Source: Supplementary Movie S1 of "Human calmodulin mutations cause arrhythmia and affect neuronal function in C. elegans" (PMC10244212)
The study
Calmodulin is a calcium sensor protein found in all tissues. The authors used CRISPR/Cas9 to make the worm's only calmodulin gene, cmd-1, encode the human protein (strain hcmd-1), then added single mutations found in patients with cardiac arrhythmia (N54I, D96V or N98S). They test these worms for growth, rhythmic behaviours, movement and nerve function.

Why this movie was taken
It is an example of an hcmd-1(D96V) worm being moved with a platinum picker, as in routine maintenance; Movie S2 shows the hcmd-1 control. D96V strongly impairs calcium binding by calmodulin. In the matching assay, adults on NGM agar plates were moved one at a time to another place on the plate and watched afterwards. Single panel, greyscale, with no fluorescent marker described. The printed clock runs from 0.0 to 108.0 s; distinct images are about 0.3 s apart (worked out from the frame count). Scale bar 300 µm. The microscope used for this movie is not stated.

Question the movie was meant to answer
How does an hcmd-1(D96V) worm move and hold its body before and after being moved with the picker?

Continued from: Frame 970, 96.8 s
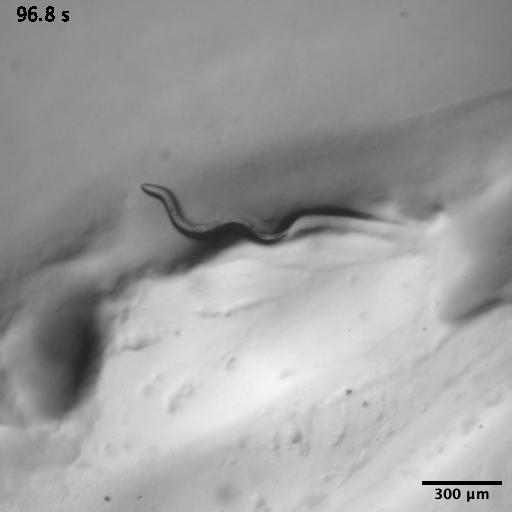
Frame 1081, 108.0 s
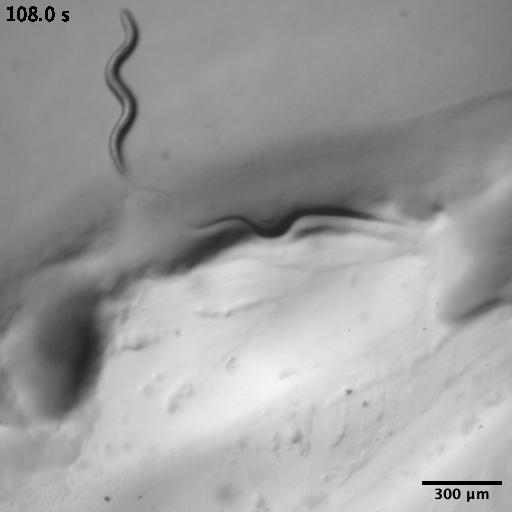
The worm's forward circuit has returned almost to its pre-pick output, about 85 s after release. It crawls at about 60–65 µm/s and then jerks backward: between 101.2 and 101.6 s the head flips to the other side and head and tail both shift back by about 50 µm. This is as fast as its normal crawling, so body muscle can again produce strong backward drive. Forward movement resumes by about 102.4 s and accelerates to about 0.1 mm/s by 108.0 s, against 0.12 mm/s before. The jerk could be a late twitch of the kind seen on the ridge, or an ordinary short reversal.

The head lays down roughly one new bend per second at the end, close to its original rhythm, and the quick extra nods are no longer obvious. Four even, alternating bends fill a body about 0.7 mm long, so B-type motor neurons and muscle are coordinated from head to tail.

Because the fastest crawling follows the tail's exit from the ridge, drag may have slowed the late recovery. The failure was reversible, fitting a transient change in excitability after strong stimulation. The hcmd-1 worm in Movie S2 crawls away within about a second of release, so the long delay fits a D96V effect, though each movie shows one animal.

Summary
Crawling needs motor neurons to bend opposing body-wall muscles alternately, with stretch feedback probably passing each bend backward. The hcmd-1(D96V) worm did this well before picking: it crawled forward at about 0.12 mm/s and swung its head about once a second. The platinum hid it from 8.8 s. Lifting and wiping back onto agar, until about 22 s, probably drove touch neurons strongly.

When uncovered at 22.4 s, the worm lay along gouged agar and did not crawl away, but it was not still. Its head reached out about 50 µm at once, then nodded and was briefly pulled back, irregularly, for about a minute. From 42 s the whole body joined in with repeated backward slips of about 20, 15, 30, 20, 15 and finally 70 µm (42–79 s), each followed by a forward return. The authors' movie title calls this muscle convulsions. The head formed strong hooks at 79–83 s, the body crept forward from about 79 s, and a travelling forward wave was clear by 88 s. Apart from one quick backward jerk at about 101 s, the worm sped up to about 0.1 mm/s by 108 s.

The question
The movie answers this clearly for posture and movement. Before transfer, the worm crawled forward with smooth alternating bends (0.0–8.4 s). After transfer, it held one sharp bend and one long shallow bend, without coiling, and measured about 0.64 mm against 0.70–0.73 mm before; this may be mild shortening, or a tilted lie. Its head twitched (22.4–83 s) and its body slid briefly back and forth (from 42 s) with little net progress for nearly a minute. Four even bends with near-original speed returned by 108.0 s. In Movie S2, the hcmd-1 control is also released beside a lump, yet crawls away within about a second at roughly 0.2 mm/s. The contrast fits a D96V effect, but each movie shows one animal, the surfaces differ, and nothing here reports calcium or which cells fail.

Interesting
First, force was available but coordination was not. Head and body muscles moved throughout the failure, so overexcited, poorly timed activity fits better than paralysis or full inhibition. I am confident of the movements, less so of their cause. Weakened calmodulin feedback on calcium channels is one guess; gain-of-function EGL-19 channels give myotonic worms in other work (PMC7255766). Calcium imaging in head neurons, A- and B-type neurons and muscle after picking would test it.

Second, the head twitched from the first second, while clear body slips began about 20 s later and were larger by the end. The front often withdrew further than the tail, as if it tugged the rest. Liquid may have held the body early on. Release on flat, dry agar would separate these.

Third, the forward wave returned as large, lasting head bends replaced small nods. Large bends might be needed to recruit the next segment through stretch, but forward creep had already begun, so this is a guess from one event. Many recoveries could be scored, and B-type neurons could be activated optogenetically during the failure.

